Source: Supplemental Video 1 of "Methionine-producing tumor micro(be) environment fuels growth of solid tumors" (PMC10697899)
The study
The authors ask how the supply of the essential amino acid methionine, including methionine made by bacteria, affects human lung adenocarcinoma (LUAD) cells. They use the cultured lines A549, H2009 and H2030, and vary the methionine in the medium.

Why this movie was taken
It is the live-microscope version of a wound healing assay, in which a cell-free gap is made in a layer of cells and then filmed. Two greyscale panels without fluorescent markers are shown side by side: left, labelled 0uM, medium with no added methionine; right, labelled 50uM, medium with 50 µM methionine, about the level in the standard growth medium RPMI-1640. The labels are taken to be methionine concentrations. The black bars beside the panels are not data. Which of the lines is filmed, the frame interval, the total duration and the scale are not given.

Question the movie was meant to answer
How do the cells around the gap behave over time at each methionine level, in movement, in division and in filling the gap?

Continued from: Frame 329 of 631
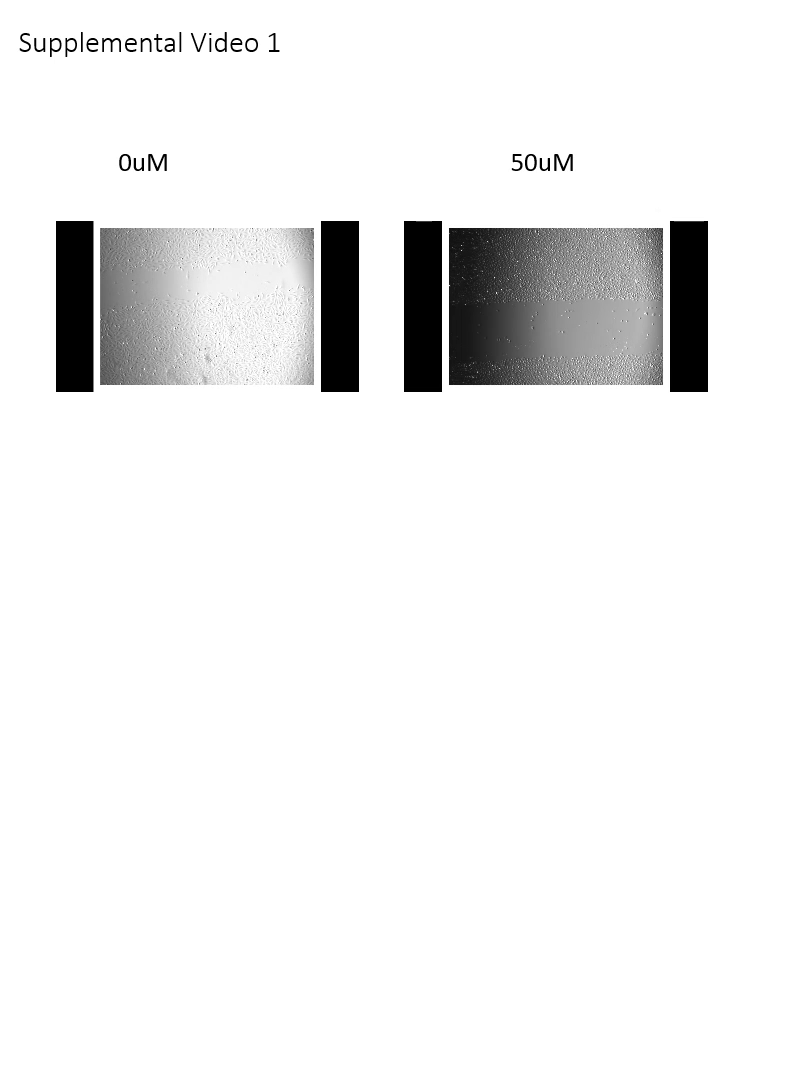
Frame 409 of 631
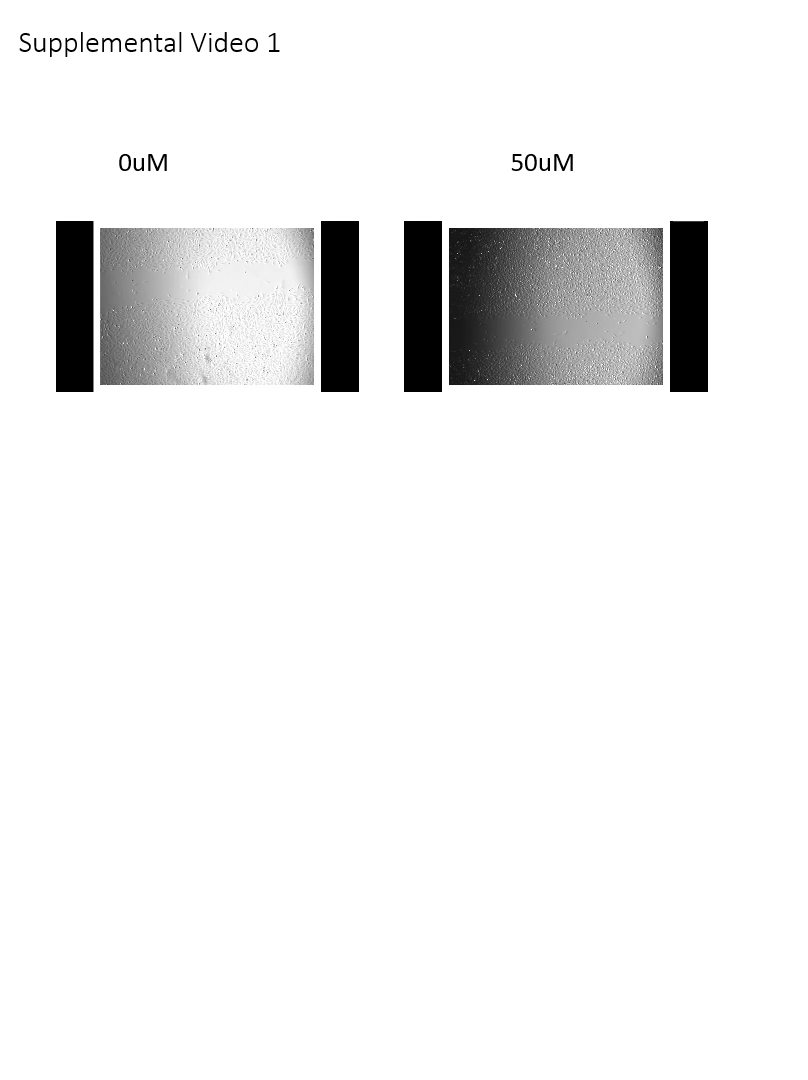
The methionine-fed cells have left their lag and are closing the gap together. Both margins move inward, slowly at first and then steadily, and the strip loses two-fifths to nearly half of its width. The fronts stay broad and joined to confluent sheets, with few cells straying ahead, so edge cells are probably pulling followers through intact junctions, though lamellipodia cannot be resolved. A few isolated bodies already in the gap lengthen and shift, so they are probably attached cells crawling too.

The starved sheets began no more slowly: over roughly the first 35 frames of either sequence the gap loses under a tenth of its width. The fed fronts then speed up to about one and a half times or more the best starved pace, so that over a similar number of frames the starved gap had lost only about a quarter, and it needed about twice as long to lose two-fifths. If both panels were filmed and played at the same interval, methionine sustains acceleration rather than merely starting movement sooner. It probably supports renewal of adhesion and cytoskeletal proteins, growth behind the front, or both. The sheets cover more area without obvious holes, but spreading could supply that as well as division, and no daughters can be followed.

The starved panel remains fixed, consistent with ended playback.

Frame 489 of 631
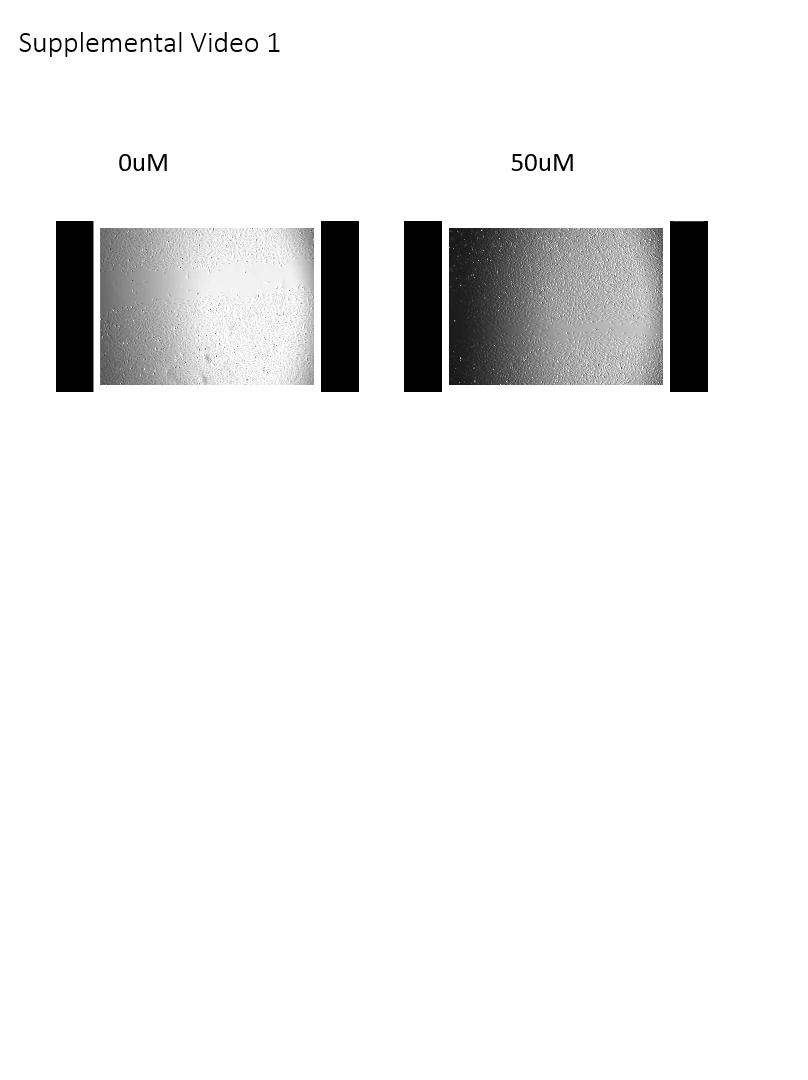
The methionine-fed cells have closed most of their gap, roughly four-fifths of its starting width. Both fronts keep advancing, at about two-thirds of their fastest pace, and by the end cells bridge the strip in places while smooth open patches remain between the bridges. Some thinly spread front cells could lie in those patches, but closure is not yet complete. Fronts that keep moving without streams of single cells fit sustained collective crawling, probably by lamellipodia, with cell-cell contacts holding each sheet together. Where the fronts meet, new contacts may begin to restrain protrusion, as in other epithelia.

At a similar number of frames after their own start, the starved cells had closed at most about two-fifths of their gap and had nearly stopped, so the difference has widened, provided both panels share a frame interval. Methionine therefore seems to sustain closure rather than merely quicken its start. The advancing sheets stay dense, which would suit added cells from division, but flattening or forward flow could also supply this cover, and no daughters can be followed. The starved panel remains fixed.

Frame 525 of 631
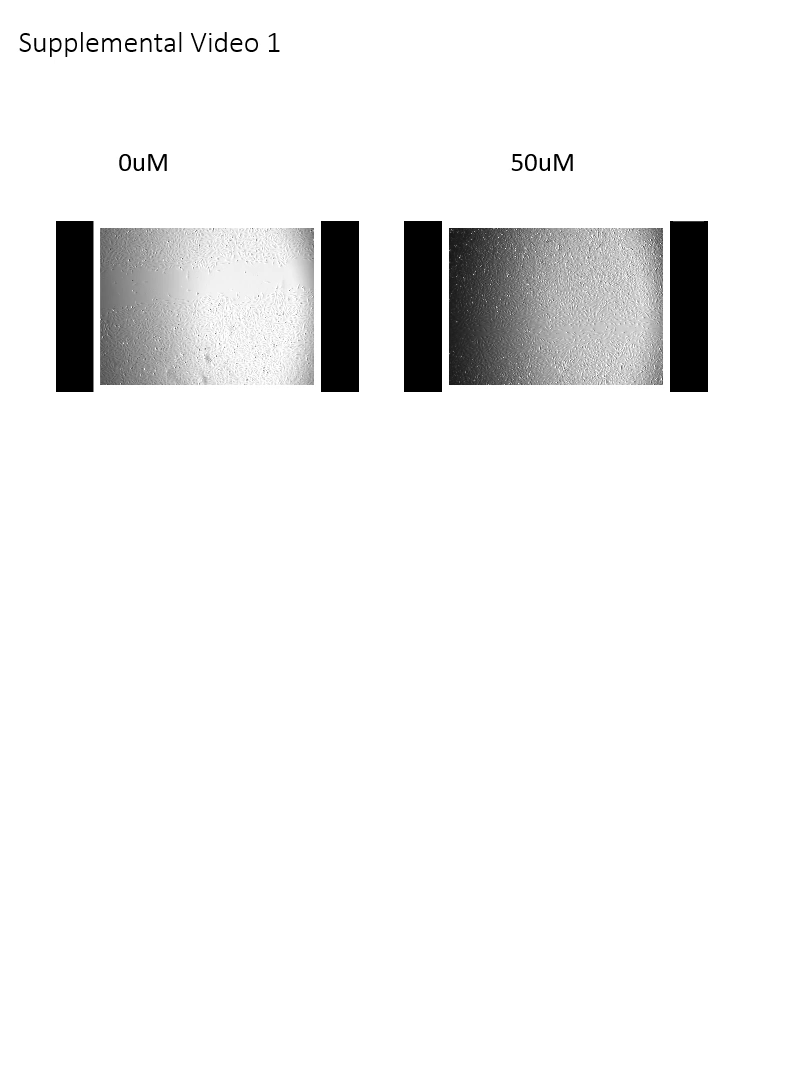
The methionine-fed cells have closed all but the last openings of their gap, with the two fronts joining along most of its length. Cobblestone relief, much of it from drawn-out cells, gradually fills the seam, and it does not reopen. Only a few small smooth patches remain, which could be bare substrate or very flat cells. In other epithelia, meeting fronts build cadherin junctions and quiet their lamellipodia. That may be starting here, but neither junctions nor protrusions can be resolved.

The starved cells kept a clear open strip to the end of their longer sequence, so with matched frame intervals their deficit is incomplete closure as well as slowness. Methionine could sustain this by supporting migration, growth or both.

Refractile bodies dotted over the fed sheet could be mitotic, loosening or loose cells. No daughters can be followed, so the contribution of division remains open. The starved panel is unchanged.

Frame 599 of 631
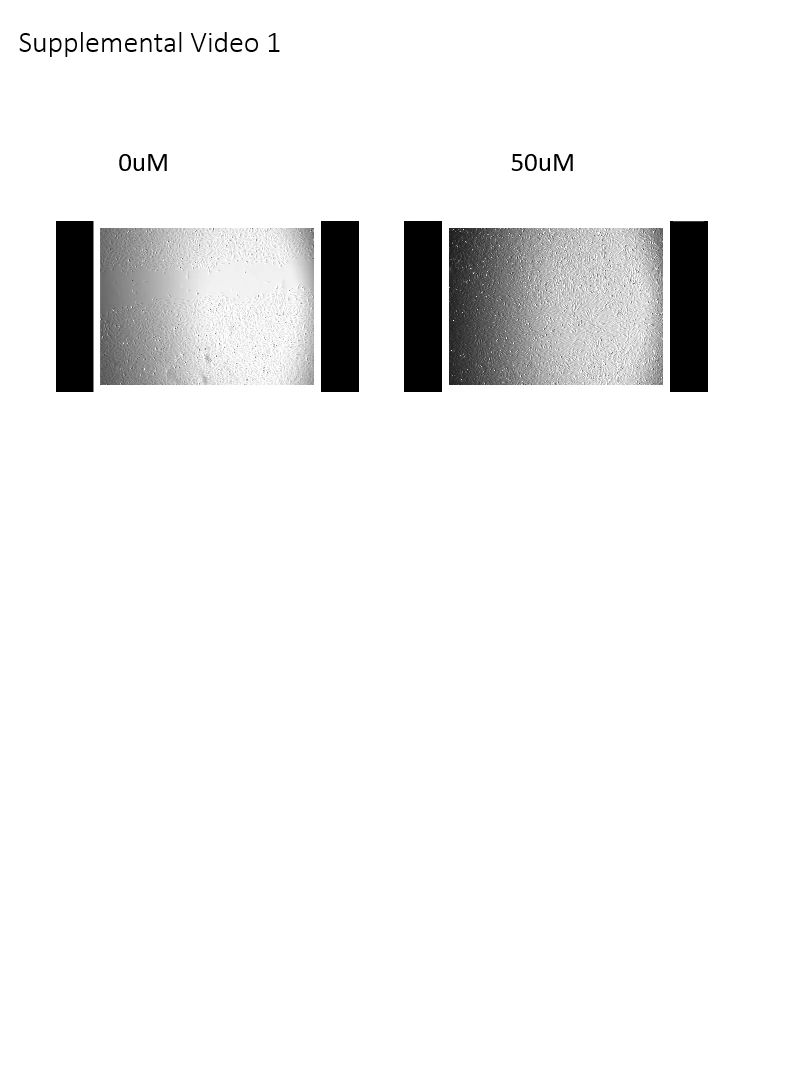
The methionine-fed cells now hold a single closed sheet: the last small openings fill by about frame 550, and the former gap then stays covered with no reopening, retraction or visible seam. The join has lasted, which fits cells from both sides gripping the substrate and each other well enough to bear the sheet's tension, though junctions remain unresolved.

With no free edge left to fill, the sheet gradually gains coarser relief, including over the old gap. Its individual elements grow slightly larger and wider apart, which gives no sign of cells packing more tightly; cells that keep spreading would fit better. In other epithelia division after closure can crowd a sheet, but that is not seen here. Focus drift could also coarsen the relief, and no daughters can be followed. Scattered refractile bodies change places or come and go without leaving holes, so they do not indicate widespread loss of cells.

The starved panel remains fixed, adding nothing about whether those cells could eventually have closed their gap.

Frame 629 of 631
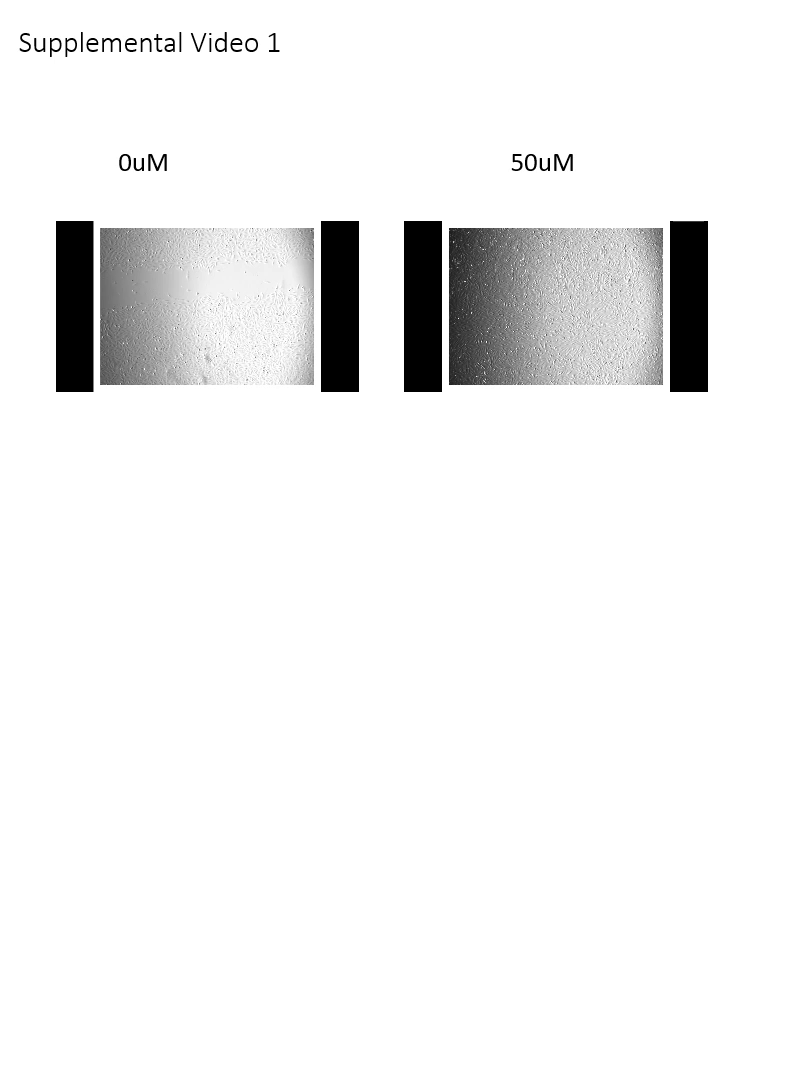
The methionine-fed cells end the movie as one closed, stable sheet. The former gap stays as densely covered as its surroundings, with no hole, retraction or returning seam, so the cells' hold on the substrate and on each other lasts to the end. Refractile bodies still shift or come and go, and some look a little more conspicuous at the end. They could be mitotic, loosening or lying loose on top, but the sheet's relief also varies from moment to moment.

The two sequences run for similar numbers of frames. If their intervals match, the fed cells closed their gap in roughly three-quarters of theirs, while the starved cells, unchanged here because their playback has ended, closed a little under half and had almost stopped. Lack of methionine therefore leaves the start of movement intact but cuts its speed and its persistence. Because no daughters can be followed, slower crawling and reduced division remain possible causes, and one field per condition cannot show how reproducible the difference is.

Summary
Cells beside a gap have a free side, where in other epithelia they polarise, extend lamellipodia and pull followers through junctions, while division adds cells behind. Here both cultures close the gap as joined sheets. The panels play one after the other, so each must be timed from its own start.

Cells without methionine barely advance at first (frames 1–19), then creep inward. The gap loses about a fifth of its width by frame 71 and about two-fifths by 193, with the advance fading from about frame 130. By the end of their playback, near frame 313, they have closed a little under half and almost stopped, with sheets intact and a clear strip open.

Cells at 50 µM start to play at about frame 317 and show no advance by 329. The gap loses two-fifths to nearly half by 409, about four-fifths by 489 and all but small patches by 525. The last openings fill by about 550, and the sheet stays closed to 629. Methionine probably sustains closure by supplying protein synthesis, methylation and growth.

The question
The movie answers this partly. For movement and gap filling the difference is clear, if the frame intervals match. Both cultures set off alike, each losing under a tenth of the gap in about 35 frames. Fed fronts then reach about one and a half times or more the best starved pace and fill their gap in about three-quarters of a similarly long sequence (325, 489, 629), whereas starved fronts slow and leave a strip (1, 193, 321). Movement is therefore reduced and cut short without methionine, but not abolished. In breast cancer lines methionine deprivation likewise slows wound closure [PMC5341870]. Division is not answered: rounded bodies appear at both levels, but none can be followed into daughters, so slower crawling and fewer new cells cannot be separated. Cell line, interval and scale are unknown, and one field per condition cannot show reproducibility.

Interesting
1. Starved cells start as fast as fed ones, then slow to roughly a tenth of their early pace by the end (frames 19–130 against 269–313). They could be spending internal methionine or existing proteins, or an early spreading phase could be ending. Confidence: high for the slowing, low for the cause. Test: add methionine or homocysteine late, and block division.

2. Starved sheets stay continuous up to their margins, without obvious holes (frames 87–313). Adhesion and survival may tolerate low methionine better than sustained closure does. Confidence: moderate for intact sheets, low for the cause. Test: image E-cadherin, paxillin and a death dye alongside front speed.

3. Refractile or rounded bodies come and go within a few frames in both cultures, in the starved sheet (frames 125–313) and the closed fed sheet (frames 545–629), without leaving holes. They could be mitotic cells, cells extruded by crowding, or loose cells lying on top. Confidence: high that they change, low for their identity. Test: film H2B-labelled nuclei with a caspase reporter at higher magnification, and count divisions and extrusions at both methionine levels.

4. Relief in the sheets grows coarser as they advance, and in the fed sheet after closure too (frames 337–621), the opposite of tighter packing. Cells may be spreading to cover new ground, so closure need not mean more cells. Confidence: low to moderate, because focus also drifts. Test: count labelled nuclei per area over time.

